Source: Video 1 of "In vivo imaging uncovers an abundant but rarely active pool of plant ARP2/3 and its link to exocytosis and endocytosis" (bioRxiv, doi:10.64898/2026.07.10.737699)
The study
ARP2/3 is a seven-subunit protein complex that nucleates branched actin filaments; in plants it is activated by the WAVE/SCAR complex. The authors tag subunits of both complexes with fluorescent proteins and film them in living Arabidopsis thaliana seedlings to study where they are and how they behave, and how they relate to the cytoskeleton and membrane trafficking.

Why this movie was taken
It is part of the basic description of one ARP2/3 subunit, ARPC2. An epidermal cell of a 5-day-old hypocotyl is filmed in an arpc2 mutant carrying estradiol-inducible GFP-ARPC2 (XVE::GFP-ARPC2), which rescues the mutant. No drug treatment is stated. Single greyscale panel: brighter means more GFP-ARPC2 signal. Variable angle epifluorescence microscopy (VAEM) lights only a thin layer at the cell's outer surface, the cortical cytoplasm. Exposure 400 ms; 151 frames; printed clock (mm:ss) runs from 00:00 to 01:00, so about 0.4 s per frame. Scale bar 5 µm. Brightness and contrast were adjusted for display.

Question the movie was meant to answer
How is GFP-ARPC2 signal distributed in the cortical cytoplasm, and how, if at all, does it change over time?

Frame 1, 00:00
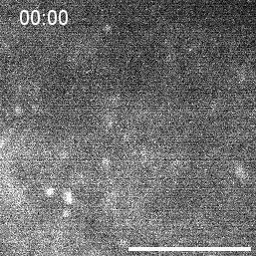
This hypocotyl epidermal cell keeps its cytoplasm as a thin layer pressed between the plasma membrane and a large vacuole, and in that layer actin filaments are continually assembled, cut and remodelled. ARP2/3 contributes by binding the side of an existing filament and nucleating a branch. From work in other systems, ARPC2 and ARPC4 form the core that docks on the mother filament, and the complex stays largely inactive until WAVE/SCAR switches it on. Because GFP-ARPC2 rescues the mutant, the tagged subunit must be functional, although its signal reports where ARPC2 is, not whether it is nucleating.

At the start, ARPC2 is in two states: a diffuse pool through the cortical cytoplasm, and a few discrete puncta. The brightest form a small group of three, the largest slightly elongated at roughly half a micrometre; fainter ones are scattered elsewhere, some barely above noise. The spots are near the resolution limit, so each could hold several complexes, perhaps on membrane or an actin patch; one frame cannot say. The diffuse signal is probably unbound complex, and its unevenness may partly reflect cytoplasm thickness or illumination. The next minute tests whether puncta persist, move, or assemble and disappear in place.

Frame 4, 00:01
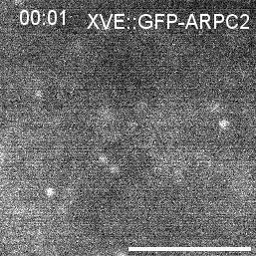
ARPC2 puncta behave in two ways within the first second: some stay anchored while others come and go within a frame or two. Of the original group of three, one punctum has held its position and stays bright, so something must be holding it, since free complex would diffuse away and blur within a single 400 ms exposure. Its two neighbours have gone, the smaller first and the elongated one after shrinking to a compact, slightly displaced spot. Their loss beside a steady punctum argues against focus drift or general bleaching. They may have dissociated, or left the thin illuminated layer on a moving vesicle or in streaming cytoplasm.

New puncta also appear. One arises about half a micrometre from an existing spot, and the pair then persists almost in place. Another becomes bright elsewhere, shifting about 0.3 µm between frames. These could be local recruitment or arrivals from deeper cytoplasm. The patchy diffuse pool also redistributes, probably through cytoplasmic movement.

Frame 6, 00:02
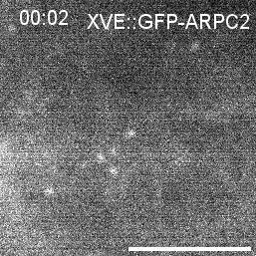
ARPC2 keeps exchanging between anchored sites and short-lived ones: over about 0.8 s three bright puncta stay essentially in place while others vanish or form. The compact spot low in the field holds its position but dims, perhaps losing complexes or moving slightly deeper. The close pair also persists, its members separating by only about 0.1 µm, barely above the position error. Such restricted motion fits attachment to a filament or membrane better than carriage on a streaming organelle.

In contrast, one of the brightest puncta disappears within a single 0.4 s frame, with no visible track leading away. That suggests release or exit from the illuminated layer. If the punctum holds only one or a few GFP molecules, bleaching in one step would look the same, and brightness on this display scale does not give the number.

A new punctum brightens about 1.6 µm from the pair where only faint signal stood one frame earlier, consistent with recruitment in place, though approach from below would look alike. The diffuse pool shifts again, probably with moving cytoplasm, while the anchored spots do not follow it.

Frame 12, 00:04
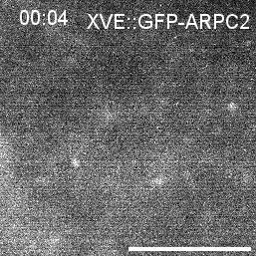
ARPC2 turns over its whole set of cortical puncta in about 2.4 s: none present at 00:02 remains at 00:04. Most vanish within one 0.4 s frame, and one lasts at least a frame longer. The "anchored" spots in earlier notes were therefore held only briefly, probably for a second or two.

New puncta repeat this pattern. One stays within about 0.2 µm for three frames, about 1.2 s, then fades out. Another starts as a broad, weak signal, becomes compact and bright one frame later, and is still held in nearly the same place at 00:04. This could be ARPC2 arriving loosely and then docking, but a particle rising into the thin illuminated layer would look similar. A third, at the far side, sharpens and stays put for two frames.

Sharp new spots beside a persisting diffuse pool argue against simple bleaching or focus loss. Short dwell times would suit transient docking on actin or membrane, but neither is labelled, and nucleation is not shown.

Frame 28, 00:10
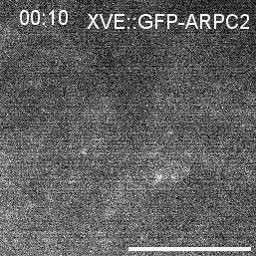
ARPC2 holds some cortical sites for much longer than others. The far-side punctum already present at 00:04 keeps its place to within about 0.05 µm until late 00:08 and is gone by 00:09. That is almost 5 s, so my earlier estimate of a second or two was too short for some sites. A fainter companion about 0.6 µm away appears by 00:05 and is gone by 00:07 while this punctum stays, so loss is site by site rather than a focus shift.

The punctum nearer the left side that docked at 00:04 also stays, brightening somewhat in place, and is still bright at the start of 00:07. It then drops to a faint remnant in one frame and is gone by 00:08, after more than 3 s. Growth without sideways movement suggests more ARPC2 joining a fixed docking site, though vertical movement remains possible. Two dimmer puncta between these sites hold position too, one for about 4 s and the other, joining near 00:07, for at least 2 s.

By 00:10 the brightest sites have emptied, and new puncta lie within a locally brighter patch. Stationary binding with variable dwell times fits best, probably on actin or the cortical membrane.

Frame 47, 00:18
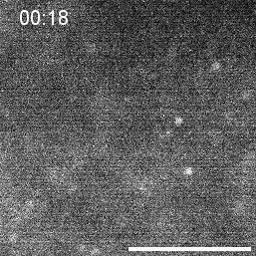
ARPC2 keeps loading and emptying cortical sites, with no sign of building a stable array. A bright punctum near the left edge at 00:12 is there for a single 0.4 s frame. By 00:13 hardly any strong spots remain although the diffuse pool persists. A site at lower left, weak from late 00:12, is bright by 00:14, fluctuates, and is gone by 00:16, about 3 s in all. A bright punctum right of centre then holds for about 1.5 s to late 00:16, and three sharp ones stand on the right at 00:18, so the pool that supplies them has not run out.

One site behaves differently. A dim punctum right of centre, loaded since late 00:08, stays in the same place through 00:18, nearly 10 s, and drops close to noise only in single frames. It is as compact as the bright puncta but about half as bright, and the spot was empty before 00:08, so a camera defect is unlikely. ARPC2 thus seems to be held here almost without interruption, perhaps as fewer complexes, on a structure that stays fixed in the cortex.

Two bright puncta on the right, in consecutive frames between 00:17 and 00:18, lie about 1.3 µm apart. They could be new recruitment or one fast-moving particle; their identity cannot be traced.

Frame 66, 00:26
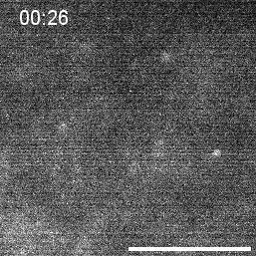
ARPC2 again occupies most cortical sites only briefly, but one bright site stays loaded for most of this interval. A punctum on the right, absent at 00:19, loads at 00:20 and is still there at 00:26, almost 6 s, with no resolvable drift. It is missing for a single 0.4 s frame at 00:21 while the dim site right of centre stays visible, so either GFP blinked or ARPC2 left and returned to the same spot. Its steady position while the surrounding diffuse pool shifts suggests a docking structure fixed in the cortex, probably a stable filament or membrane domain.

Other sites turn over around it. The upper-right punctum from 00:18 holds near full brightness until 00:20 and is gone by 00:21, an abrupt rather than gradual loss. The dim site right of centre flares briefly at 00:19 and empties after 00:21, about 13 s after it first loaded, so a weak punctum can outlast bright ones.

On the left, a punctum appears at 00:21, shifts about 0.45 µm in 0.8 s while sharpening, then stops and stays bright through 00:24 before vanishing within one frame. If it is one particle, ARPC2 arrived by a short sideways move and then docked. It matches the longer-lived right-hand punctum in brightness, so brightness does not predict dwell time.

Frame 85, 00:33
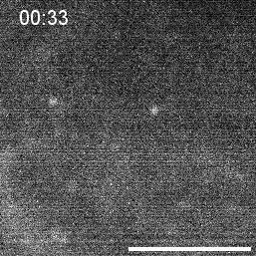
ARPC2 stays on the long-lived right-hand site until late 00:28, extending its occupancy to more than 8 s, broken only by the one-frame gap at 00:21. It remains compact, bright and fixed to within about 0.02 µm, dims in its last frame, and is gone by 00:29. Such abrupt loss suggests that everything at the site leaves together, or that its carrier leaves the illuminated layer; if only one or a few GFPs are present, bleaching could also do it.

A lower site switches in the same way. ARPC2 is weak there for one frame at 00:27, full by the next, roughly constant until the start of 00:30, and absent one frame later, all without resolvable drift. A plateau with sharp edges fits a site being filled and emptied quickly, rather than a slow build-up and decline.

Replacement sites fill elsewhere. One, nearly 2 µm from the lost punctum, holds from late 00:28 to 00:31. Another, right of centre, appears at full brightness within one frame at 00:30 and persists to 00:33, shifting about 0.2 µm before returning, as if tethered to something flexible. A left-side punctum joins by 00:32 and stays. Several puncta at 00:29 thus give way to two at 00:33, consistent with independent turnover of sites.

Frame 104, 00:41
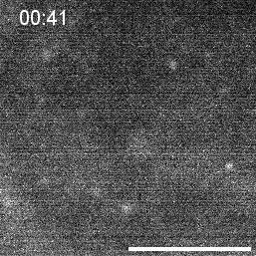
ARPC2 refills the cortex with new sites as old ones empty: two clear puncta at 00:33 become six or more by 00:40, so the earlier thinning was a fluctuation, not lasting depletion of the pool. The left-side punctum stays in place until the start of 00:37, about 5 s after its appearance, then goes within a frame; its partner right of centre had already gone by 00:34.

New sites differ in how they load. Right of centre, ARPC2 is faint at 00:35, climbs over about 1.2 s to full brightness by late 00:36, holds there without drifting until 00:40 and is gone one frame later. The slow rise fits complexes joining one after another, or a particle settling into the illuminated layer; the sudden end fits loss of everything at once. A lower site is different: it goes from empty to bright within one frame at 00:40 and empties during 00:41.

An upper-right site holds from 00:36 to 00:41 without a gap, shifting over about 0.2 µm, and it dims and broadens at 00:40 but then sharpens again. That suggests ARPC2 on a mobile or loosely tethered attachment, probably actin or membrane.

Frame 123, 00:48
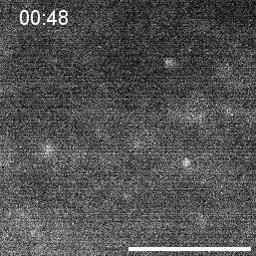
ARPC2 now shows two ways of being held for a long time. The upper-right site, loaded since 00:36, is still occupied at 00:48 in every frame, over 12 s, but its punctum has wandered over about 0.4 µm. That is far too slow for free complex, whose motion would blur it within one exposure, and too loose for a rigid anchor. ARPC2 there is probably on something mobile, such as membrane or a flexible filament, although actin and membrane remain unlabelled.

A second site fills right of centre by 00:43. The signal broadens for one frame and then settles about 0.2 µm away by 00:44, as if ARPC2 docked there, or a neighbouring site replaced the first. It then stays put to within about 0.02 µm through 00:48, a truly fixed attachment beside the wandering one. Because this neighbour does not move, the wandering is not drift of the cell or stage. Farther right, another punctum dims at 00:43, brightens at 00:44 and is almost gone by late 00:46, so occupancy can fluctuate before loss.

On the left, a punctum shifting less than 0.2 µm from 00:46 to 00:47 is replaced by a broader one about 1 µm away at 00:48; movement and new recruitment cannot be separated. Broad patches come and go within about a second, probably cytoplasm or organelles passing beneath rather than docked complexes.

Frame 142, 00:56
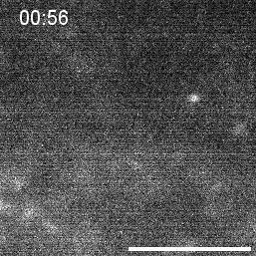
ARPC2 finally leaves both of its long-held sites, one after the other, so even lasting docking is temporary. The wandering upper-right site, loaded since 00:36, is still occupied at 00:50 but gone by 00:51, nearly 14 s in all. The fixed site right of centre stays within about 0.1 µm until late 00:52, dims over its last second, and is gone by 00:53, about 9 s after it filled. It had not moved at 00:51, when a broad diagonal band of diffuse signal, probably a cytoplasmic strand, lay beside it.

Not all ARPC2 is stationary. Near the centre, a punctum that appears at 00:54 travels about 0.5 µm in one direction over 1.2 s and is gone later in 00:55. Another, on the right, shifts the best part of a micrometre between 00:50 and 00:52. Such short runs could be carriage on a vesicle or with moving cytoplasm.

New sites still load. A sharp one on the right, from 00:54, later spreads and dims nearly in place. The brightest punctum at 00:56 filled within one frame late in 00:54, within 0.2 µm of one seen at 00:51 and then missing for about 3 s. That could be reuse of a docking site, or coincidence. Recruitment this strong late in the movie shows that the supply is not exhausted, although bleaching could still end individual puncta.

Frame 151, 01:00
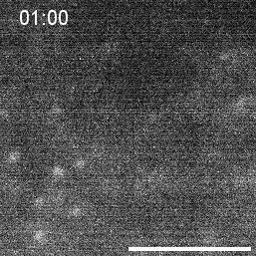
ARPC2 ends the minute as it began, still loading and emptying cortical sites over a persistent diffuse pool. The brightest right-hand punctum, present since late 00:54, stays within about 0.15 µm until 00:58, then is almost gone one frame later. Its dimmer companion about 2 µm away weakens but holds nearly in place, then disappears in the same step. Such paired loss could be coincidence, or cortex there moving out of the illuminated layer, so not every disappearance need be release.

Two other bright puncta, one near the centre and one at the right edge, last under a second. At left, ARPC2 is broad and weak at 00:58, becomes compact one frame later and then stays put to the end. Neighbouring sites fill around it, giving about six puncta by 01:00.

Over the minute, ARPC2 thus binds briefly at mostly fixed sites, from one frame to nearly 14 s, with only occasional short sideways runs. Docking on actin or membrane remains probable but untested here, as does branch nucleation.

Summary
ARP2/3 nucleates new actin filaments from the sides of existing ones, so it must be available throughout the cortex yet act at particular places. ARPC2 here occupies two states: a diffuse pool in the thin cortical cytoplasm, probably mostly unbound complex, and small puncta where it is held. The three bright puncta grouped at 00:00 were soon lost, and by 00:04 every punctum was new. Loading and emptying then continued all minute. Over half of the clear puncta were seen in a single 0.4 s frame and fewer than one in ten lasted 3 s, but one bright site held for about 8 s (00:20–00:28, with a one-frame gap), a dim one for about 13 s (00:08–00:21), and another for nearly 14 s (00:36–00:50). Most held sites did not move, some to within 0.02 µm; the longest-lived one wandered over about 0.4–0.5 µm, and a few puncta made short sideways runs. Overall signal fell by about 30%, probably through bleaching, yet clear puncta stayed near two per frame throughout, so the supply was not exhausted. The likely interpretation is transient docking on cytoskeleton or membrane, but neither was labelled, and branch nucleation was not observed.

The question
GFP-ARPC2 is distributed as a diffuse, uneven cortical signal with a few scattered puncta, and the puncta change continually, appearing and disappearing mostly at fixed positions. The movie answers this clearly at a descriptive level. Frames 00:00 and 00:04 show complete replacement of the puncta. Frames 00:20–00:28 and 00:36–00:50 show prolonged occupancy, and 01:00 shows continued loading. It answers only partly how the change occurs: recruitment and release fit best, but movement into and out of the thin illuminated layer, or bleaching of puncta holding few GFPs, can look the same. Lifetimes of dim puncta remain uncertain because they approach noise, and one cell cannot show how typical this is.

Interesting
1. Dwell times vary widely, and brightness does not predict them: equally bright puncta at 00:22–00:24 had different fates, and a site half as bright lasted about 13 s. In single-molecule work with purified proteins, most ARP2/3 complexes that land on a filament leave within about a second without making a branch (PMC3762362), so brief puncta here might be failed docking. Confidence: good for the variation, low for the cause. Track many puncta alongside an actin marker, with and without latrunculin B or SCAR/WAVE mutations.

2. Long-held sites are not all alike: the one right of centre (00:44–00:52) was fixed, while the upper-right one (00:36–00:50) wandered as if diffusing slowly, at roughly 0.002 µm² per second. ARPC2 may sit on a rigid structure in one case and on membrane or a mobile carrier in the other; in fixed Arabidopsis pavement cells ARP2/3 associates with organelles, actin and microtubules (PMC3709099). Confidence: good for the difference in motion, low for the cause. Co-image membrane, actin and microtubule markers, and compare mobility after depolymerizing each polymer.

3. Most well-resolved puncta switched on and off within about one frame and stayed at a steady brightness between, although one right of centre rose over about 1.2 s from 00:35. This suggests single complexes or small clusters that bind and leave as a unit, or one-step bleaching. Confidence: good for the abrupt changes, low for the mechanism. Film faster at several laser powers, count bleaching steps, and add a second ARP2/3 subunit and a depth reference.

